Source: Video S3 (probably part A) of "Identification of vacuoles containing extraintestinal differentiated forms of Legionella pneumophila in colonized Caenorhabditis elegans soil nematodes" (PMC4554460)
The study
The authors feed the bacterium Legionella pneumophila to the soil nematode Caenorhabditis elegans and use live DIC imaging and electron microscopy to ask where the bacteria go and what forms they take. Amoebae, a known natural host of this bacterium, are filmed for comparison.

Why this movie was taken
Video S3 has two parts, A an uninfected amoeba and B an amoeba infected with L. pneumophila (Lp02 thyA comp) for 96 h at 25°C. The file carries no label saying which part it is; file order and the look of the frames suggest the uninfected control, but this is not certain. It shows one live Acanthamoeba castellanii cell on a slide under a coverslip, in a single greyscale panel without fluorescence. The methods give a 150X glycerin objective for amoebae. Scale bar 2 µm. No clock is printed and the frame interval is not stated. The first frame is much darker than the last.

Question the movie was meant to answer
What do the cell and its contents look like, and how do the contents move?

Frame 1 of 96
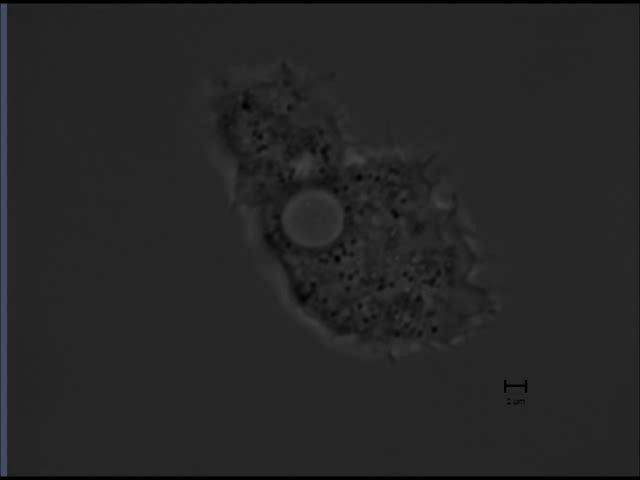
This is a single Acanthamoeba castellanii trophozoite, the feeding form of a soil and freshwater amoeba. In this species, actin assembly at the cortex pushes out broad pseudopods and tapering spikes called acanthopodia, while myosin II drives most movement of the crowded granules (PMC5155589). Food bacteria are engulfed into phagosomes and digested. Because water enters by osmosis, a contractile vacuole fills and expels it repeatedly. Legionella subverts the phagocytic route and multiplies in a vacuole that evades lysosomes (PMC13081727). In the paper's companion recording, the compartment marked LCV is a pale, rounded, finely granular body about 7.5 µm across, so that is what to look for here.

The amoeba now looks intact and spread, about 30 µm long without its spikes, with two granule-filled lobes joined at a waist and acanthopodia mainly at the narrow lobe's tip and along the broad lobe's margin away from the vacuole. The smooth, clear sphere near the waist, about 5.5 µm across, is probably the contractile vacuole, usually the largest in this amoeba (PMC5155589), though a large food vacuole would look alike; it shows no nucleolus, so it is not the nucleus. The submicron dark granules are probably a mix of mitochondria, lipid droplets and lysosomes. No compartment like the companion's LCV is evident, which fits an uninfected cell, but this dim frame cannot exclude a few bacteria, and a single frame cannot show movement.

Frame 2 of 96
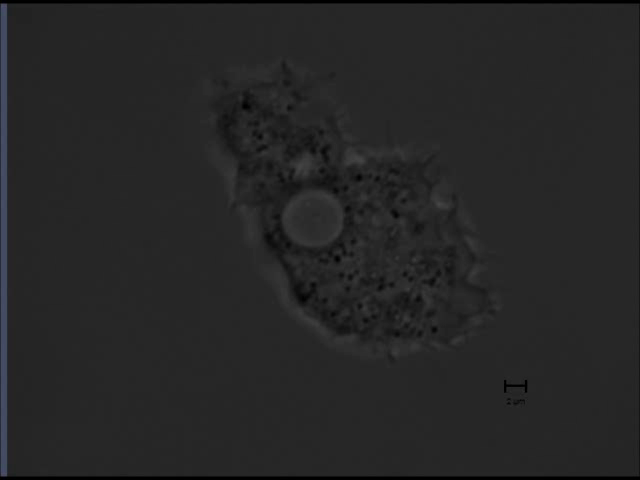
The amoeba does not visibly change over this one-frame step: the granules hold the same positions, the acanthopodia keep their outlines, and the presumed contractile vacuole stays round, at the same diameter and in the same place beside the waist. This is not evidence that the cytoplasm is at rest. In living cells of this species, granules are kept moving mainly by myosin II, with purely thermal diffusion negligible in so crowded a cytoplasm (PMC5155589). So complete a match therefore most likely means that the same image is shown twice. For the same reason, the steady vacuole cannot yet be assigned to a phase of filling, and its identity still rests on its appearance alone. A later collapse and refilling would support the contractile vacuole reading, while the lack of any such cycle would leave room for another fluid-filled compartment, such as a large food vacuole or macropinosome.

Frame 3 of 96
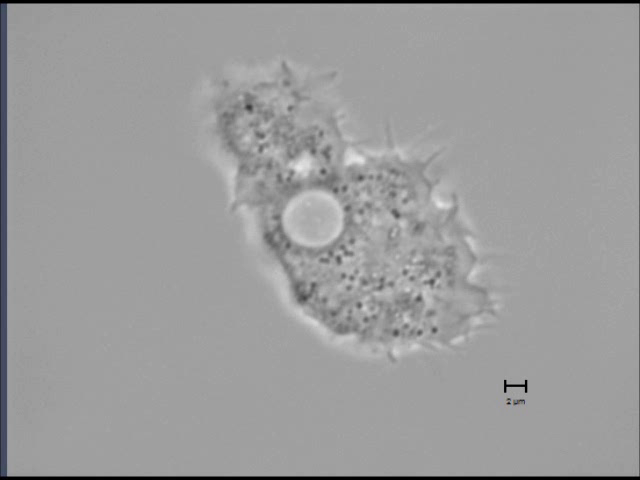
The amoeba is already moving its granules while its outline stays put. The dark granule near the tip of the narrow lobe has shifted about 0.35 µm toward the waist, and small groups around it have rearranged; the rise in image brightness makes the cell easier to read but does not account for these shifts. One step cannot separate local jitter from directed transport.

Fine acanthopodia, tapering spikes supported by actin bundles, stand out along the broad lobe's side facing away from the vacuole and at the tip of the narrow lobe, while the opposite flank is smoother. They probably did not grow in this step, since several were faintly present before. Behind the spikes at the far corner of the broad lobe lies a paler, granule-poor zone, probably hyaline ectoplasm, where a dense actin network excludes organelles. Whether this is an advancing front needs later movement.

The large sphere remains about 5.5 µm across, and its interior still lacks a dense nucleolus, strengthening the fluid-vacuole reading. No Legionella-like vacuole is apparent.

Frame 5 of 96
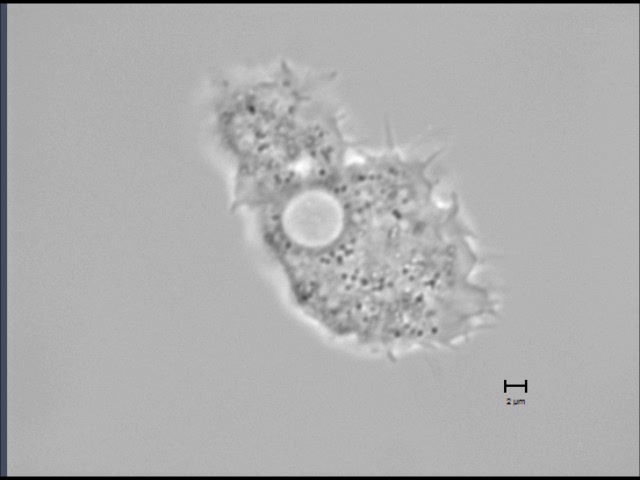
The amoeba keeps its granules moving by small steps, while its outline stays put. The dark granule in the narrow lobe has shifted another 0.25 µm or so toward the waist, the same way as before, and a few granules near the broad lobe's lower margin have changed sharpness, probably by moving slightly through the focal plane. Others, including the cluster beside the large vacuole, keep nearly the same arrangement. Two steps in one direction by one granule hint at a short driven run, but neighbours do not follow it, so this is not a stream carrying the whole interior. Images are being shown twice before each change, so the motion appears in jumps, and no speed can be given.

The acanthopodia and the granule-poor zone hold their positions, so there is no sign yet that this zone is an advancing front. The presumed contractile vacuole remains about 5.5 µm across, showing neither measurable filling nor expulsion.

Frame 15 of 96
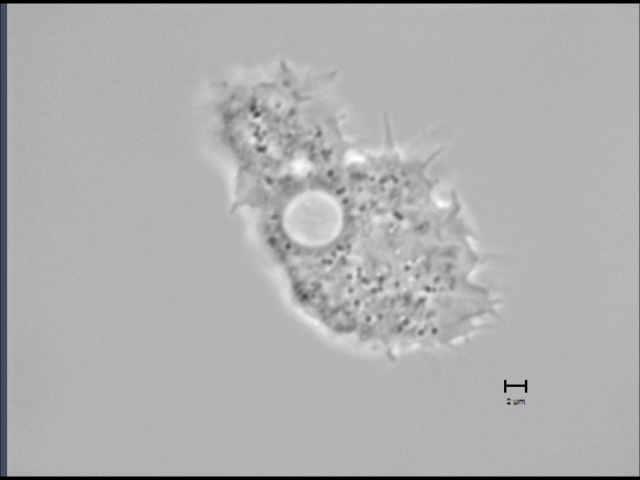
The amoeba is stirring its organelles locally while most of its cortex stays nearly fixed. The granule cluster beneath the large vacuole has loosened and rearranged, and several granules in the narrow lobe now stand out as a short, sharper chain, partly because they have probably moved into focus. These changes build up gradually and follow no shared direction, which strengthens the case for local movement over bulk streaming. In this species short pushes from myosin II are a likelier cause than thermal motion (PMC5155589), although nothing here labels a motor.

Mobility also differs between neighbours: the dark paired granule in the middle of the broad lobe and one near its lower edge barely move while others rearrange. They may be tethered to, or caught in, the cytoskeletal network, though being larger could also slow them.

The acanthopodia keep their bases and lengths, and the granule-poor zone does not advance, but the smooth lower edge draws in by about 0.2 µm. The presumed contractile vacuole narrows slightly, from about 5.45 to 5.3 µm, which is the opposite of filling. No Legionella-like vacuole appears.

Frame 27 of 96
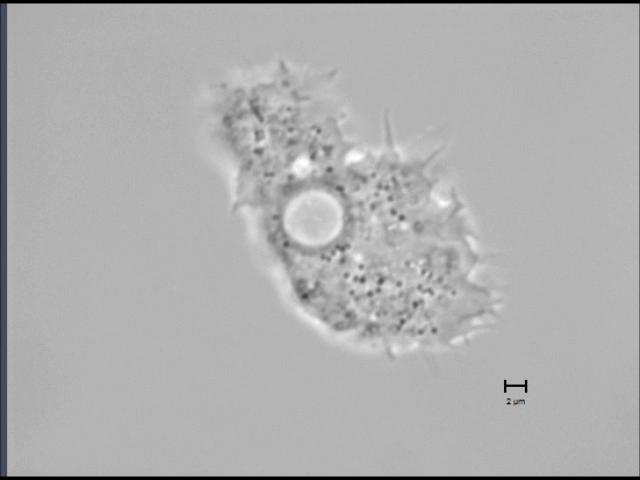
The amoeba keeps mixing its organelles locally behind a slowly changing cortex. Granules beneath the large vacuole gather into a short row against its lower margin, while those in the upper part of the broad lobe spread apart. Neighbouring groups move in different ways with no common direction, which again favours local jitter and short motor-driven runs over bulk streaming.

The dark paired granule I suggested might be tethered has separated into two distinct bodies, so it is less firmly held than I thought. The granule near the lower edge still scarcely moves, although the smooth edge farther along draws in by another 0.2 µm.

The large vacuole narrows a little more, to about 5.25 µm, so it is losing rather than gaining volume. Its dark surround looks slightly stronger, possibly the membrane-rich layer around a contractile vacuole, but a small focus shift could explain this, as well as the sharper small vesicle-like body above it. One elongated dark body in the narrow lobe could be overlapping granules, a mitochondrion or a bacterium; no Legionella-like vacuole is visible.

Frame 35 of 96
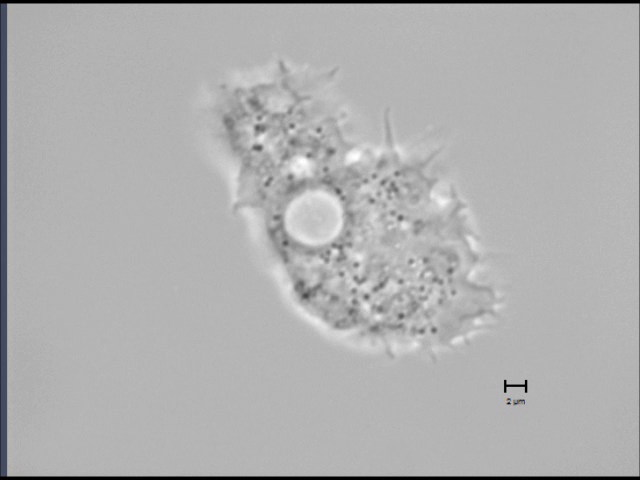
The amoeba keeps reshuffling its organelles while its cortex changes only slowly: the smooth flank on the vacuole's side and the lower edge each draw in by about 0.1 µm, and the spiny far margin holds still. The elongated dark body in the narrow lobe resolves into separate rounded granules, so overlapping granules now seem a better explanation than a bacterium. The row beneath the large vacuole loosens again, suggesting a passing arrangement rather than stable docking. Granules still share no direction, while the one near the broad lobe's lower edge hardly moves and remains the best candidate for a tethered or caged organelle.

Late in the interval, a pale, rounded area about 2 µm across becomes visible near the tip of the narrow lobe. It may be a fluid-filled vacuole, such as a macropinosome or a small contractile vacuole, that has formed, grown or simply drifted into focus; whether it persists and enlarges should help separate these. The large vacuole pauses at about 5.25 µm without discharging, so the contractile reading remains unconfirmed. No Legionella-like vacuole is visible.

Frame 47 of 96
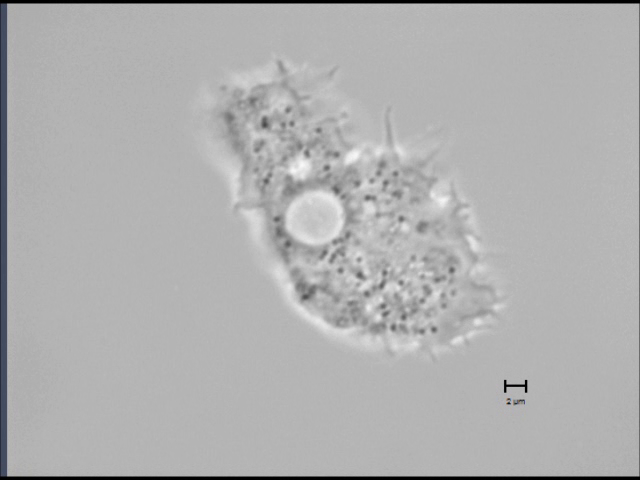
The amoeba begins to reshape its margin while it continues to mix its organelles. A notch between two spiny projections on the broad lobe's far margin, beside the granule-poor zone, starts to fill in, probably as actin assembly pushes hyaline cortex into it, while the smooth flank and lower edge on the other side draw in by about 0.2 µm. The acanthopodia stay in place.

Beneath the tall acanthopodium, a tight granule group loosens, and some granules now lie closer to the spike's base. Granules below the large vacuole regroup into a short slanting row, so this rearrangement recurs without producing shared flow. The granule near the broad lobe's lower edge is still nearly fixed, as is its immediate neighbour, suggesting a local patch of stiffer cortical cytoplasm rather than one tethered organelle.

The pale area near the narrow lobe's tip fades instead of enlarging, which argues against a steadily filling vacuole. It probably left focus, although shrinkage or emptying is possible. A pale vesicle about 1 µm across becomes clearer beside the large vacuole, and a grey body sharpens farther into the broad lobe; both could have drifted into focus. The large vacuole stays near 5.2 µm, with no visible fusion or discharge, and no Legionella-like vacuole appears.

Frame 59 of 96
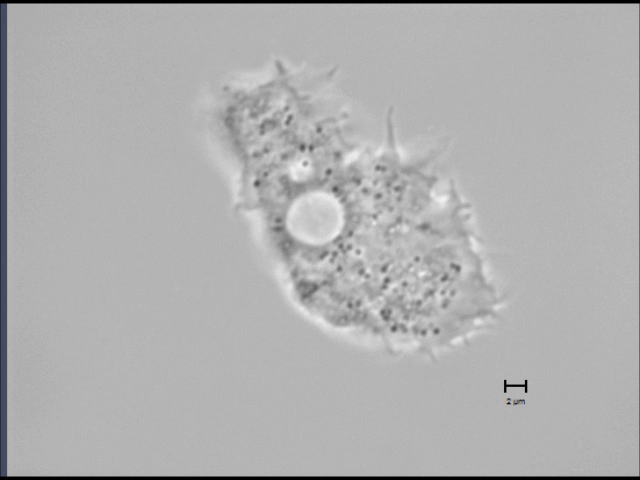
The amoeba pushes the notch in its far margin outward, by about 1.1 µm, until the two neighbouring projections merge into one straighter edge. The cortex filling the gap is free of granules, as expected if actin assembly rather than inflowing cytoplasm makes the advance. The smooth flank opposite draws in by about 0.1 µm, so the cell is slowly shifting shape rather than sitting still.

Inside, a dark granule that lay at the rim of the small bright vesicle above the large vacuole slides about 0.6 µm inward over it and remains within its outline for the rest of the interval. Because it arrives from outside, it most simply passes above or below the vesicle or is docked on its membrane; it is unlikely to be residue that was already enclosed.

The grey body in the broad lobe changes from rounded to narrow and elongated, about 1.5 µm long. An organelle turning or leaving focus, perhaps a mitochondrion, could produce this; one isolated rod-like profile is weak evidence for a bacterium. The dark clump in the narrow lobe loosens, whereas granules at the corner end of the lower edge move little. The pale vesicle beside the large vacuole fades without visible fusion, and the vacuole narrows to about 5.1 µm without discharging.

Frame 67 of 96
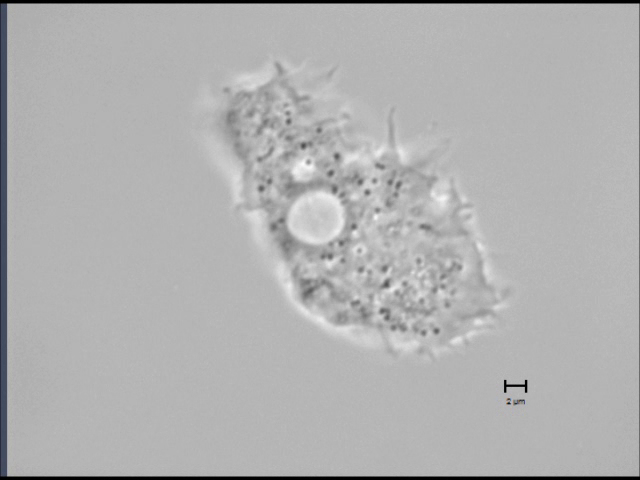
The amoeba extends its advancing margin sideways: next to the filled notch, the adjoining hollow now starts to move outward, by about 0.4 µm. The bright recess between the lobes at the waist, which had been narrowing, also fades, as the gap closes or the cell edge there leaves focus. Organelles continue to mix behind this edge without a common direction.

The small bright vesicle above the large vacuole shifts about 0.3 µm toward the broad lobe, and the dark granule lying over it keeps roughly the same place within its outline. This modestly favours attachment over a chance crossing, but one small step cannot decide between them, since close neighbours can also drift together.

Deeper in the broad lobe, granules scatter and several pale spots appear, some with dark centres. Because submicron granules can turn pale when slightly out of focus, these may be the same organelles moving in depth, and the fading pale "vesicle" I described earlier could have been one of them.

The granules along the lower edge again hold position, as does the narrow grey body. A short curved profile in the narrow lobe could be aligned granules or a mitochondrion. The large vacuole stays near 5.1 µm and does not discharge, so its contractile role is still unproven.

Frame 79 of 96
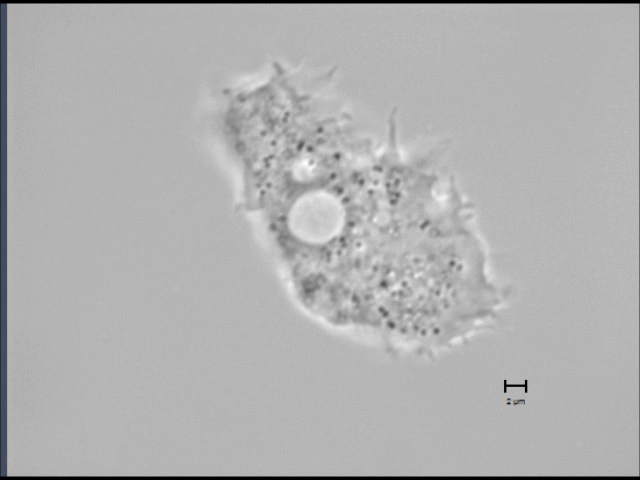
The amoeba finishes smoothing its far margin: the second hollow moves out by a further 0.5 µm, so the spiny, scalloped edge becomes one continuous curve with a clear, granule-free rim behind it. Local mixing continues inside, and two rod-like profiles now look more like granules in contact. The curved profile in the narrow lobe breaks into separate dots, and the narrow grey body in the broad lobe tilts and takes on a two-lobed outline. This weakens the case for bacteria, although a pair of granules and a constricted organelle are hard to tell apart.

Beneath the tall acanthopodium, granules draw into a compact column early in the interval and stay clustered. Similar groups have formed and loosened before, so this need not mean transport into the spike.

A pale, rounded body about 1.3 µm across gradually appears beside the large vacuole, either a vesicle entering focus or one that has swelled. The dark granule still accompanies the small bright vesicle, off-centre within its outline, which fits attachment to its surface or simple overlap. The large vacuole narrows to about 5.0 µm, again without discharging.

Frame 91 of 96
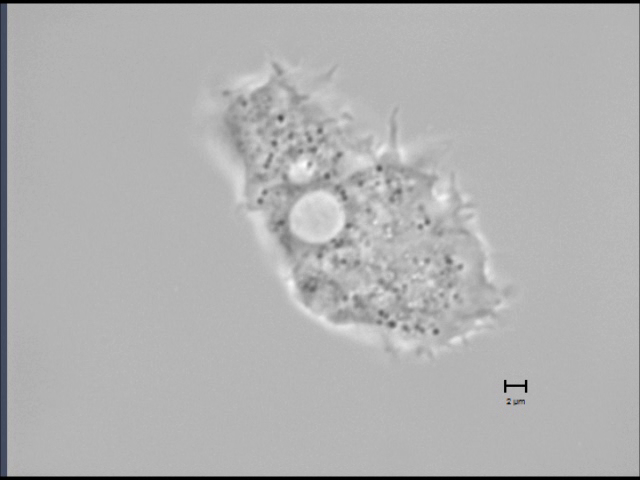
The amoeba continues local mixing behind a far margin that has stopped advancing, while the smooth flank on the vacuole's side draws in by about another 0.1 µm. The narrow grey body in the broad lobe now separates into two round granules. This favours granules in contact over a constricted organelle, and removes one of the better candidates for a rod-shaped bacterium.

The small bright vesicle shifts about 0.3 µm toward the narrow lobe's flank, and its dark granule shifts by a similar amount the same way, staying off-centre within the outline. This is the second time the two have moved together, which fits a granule attached to the vesicle, though nearby organelles carried by the same patch of cytoplasm would look alike. The column beneath the tall acanthopodium loosens, as earlier groups did, and the pale body beside the large vacuole fades without visible fusion, probably by leaving focus.

At the end, a thin boundary crosses the waist and narrow-lobe granules sharpen. It may mark a surface fold or the edge of a thicker region, but a focus shift could reveal it without the cell constricting. The granules at the corner end of the lower edge stay put, and the large vacuole narrows slightly, to about 4.9 µm, still without discharging.

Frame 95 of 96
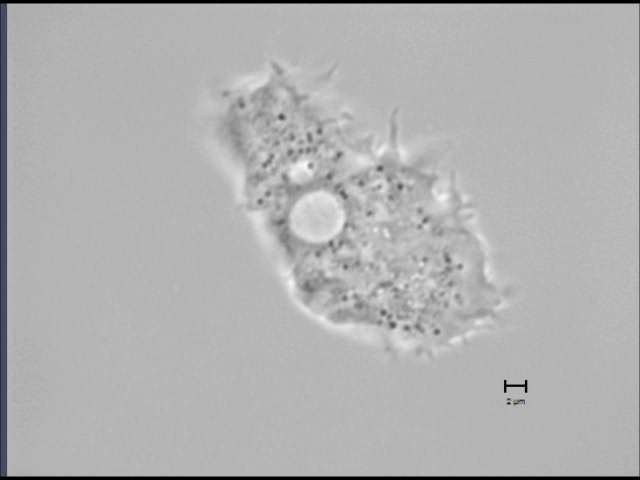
The amoeba ends the movie still mixing its organelles locally, with no measurable change in its margin over this short interval. Granules beside the small bright vesicle gather into a loose row of distinct dots, while the group beneath the tall acanthopodium disperses further and the dark patch by the smooth flank becomes more diffuse. A granule at that spike's base and those at the corner end of the lower edge hold position, which fits stiffer cytoplasm near the cortex.

The thin boundary across the waist fades without any change in cell width, so a focus shift now explains it better than constriction. The dark granule moves out to the small vesicle's margin, which favours surface contact or overlap over enclosure.

The large vacuole stays near 4.9 µm. Having shrunk gradually from 5.5 µm without discharging or visibly fusing, it has shown no filling and emptying cycle, so its contractile role is unproven and slow water loss from another fluid-filled compartment is as plausible. With no compartment resembling the companion recording's LCV and no bulk streaming, the contents look uninfected, though scattered bacteria cannot be excluded.

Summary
The *Acanthamoeba* cell mixes its organelles locally while it slowly reshapes its actin-rich margin and its largest vacuole shrinks. Most images are shown for two frames, so 1 and 2 match, but granules have already moved by frame 3 and keep moving to frame 95. Between distinct images they step about 0.12 µm, tend slightly to keep their direction, and share it only with neighbours within about 2 µm. That persistence points to driven motion as well as random jitter; in this species myosin II is the main known driver and thermal diffusion is negligible (PMC5155589). One granule near the broad lobe's lower edge stays within 0.25 µm throughout.

The smooth flank on the vacuole's side draws in steadily, by about 0.9 µm, and the lower edge by about 1.3 µm. On the opposite, spiny margin a notch fills outward by about 1.1 µm, mostly between frames 47 and 59, and the adjoining hollow follows by about 1 µm between frames 59 and 79. Retraction on one side and advance on the other suggest a small shift of the cell rather than a resting cortex. The large vacuole narrows from about 5.5 to 4.9 µm, with a pause around frames 27-41, and never visibly discharges. Without a clock, no rates can be given.

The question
The movie largely answers the question for this cell: an intact, spread trophozoite with acanthopodia, abundant submicron granules, one large clear vacuole and a small bright vesicle, whose contents mix locally without bulk streaming. The paper's companion recording carries the label LCV over a pale, finely granular compartment about 7.5 µm across, beside what is probably the nucleus with its nucleolus. No such compartment appears here, and two rod-like candidates resolved into granules (frames 79 and 91), so this is very probably the uninfected part A. Similar dark granules fill both cells, so they are not themselves a sign of infection. The same tracking finds shared movement across the whole companion cell, so shared flow would have been detected here. Its cell also changes shape more, so one pair cannot tell whether infection alters motion. The movie cannot identify the granules, exclude scattered bacteria or locate the nucleus.

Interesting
The large vacuole loses nearly 30% of its volume if spherical, while its edge stays equally sharp. The largest vacuole in this amoeba is usually contractile (PMC5155589), but gradual shrinkage without collapse fits water loss from a macropinosome or food vacuole at least as well; macrophage macropinosomes shrink as ions leave and water follows (PMC9203271). Confidence is moderate to high for the smaller profile but low for the cause, since vertical movement of the vacuole could contribute. Timed z-stacks with a fluid-phase dye and a contractile vacuole marker would test this.

The far margin advances in two neighbouring places in turn, each granule-free, while the opposite flank retracts. Confidence is high for the movement and low for the mechanism. Labelled actin and myosin, filmed over a longer timed sequence, would show whether actin assembly leads the advance and whether the cell goes on to crawl.

Granules at the corner end of the lower edge hold position while others mix, possibly held by cortical actin; a granule nearer the retracting flank moves about 1.5 µm, so the anchorage is local. Confidence is moderate for the difference and low for the mechanism. Fast particle tracking with labelled actin, before and after latrunculin or myosin II inhibition, would test this.

A dark granule slides from the rim of the small bright vesicle over it by about frame 52 and stays within its outline to frame 95, ending near the margin. Docking or overlap fits better than residue enclosed from the start, though its steps follow the vesicle no more closely than those of some neighbours. Confidence is low. Lysosome and fluid-phase labels with z-stacks, or correlative electron microscopy, would separate these.

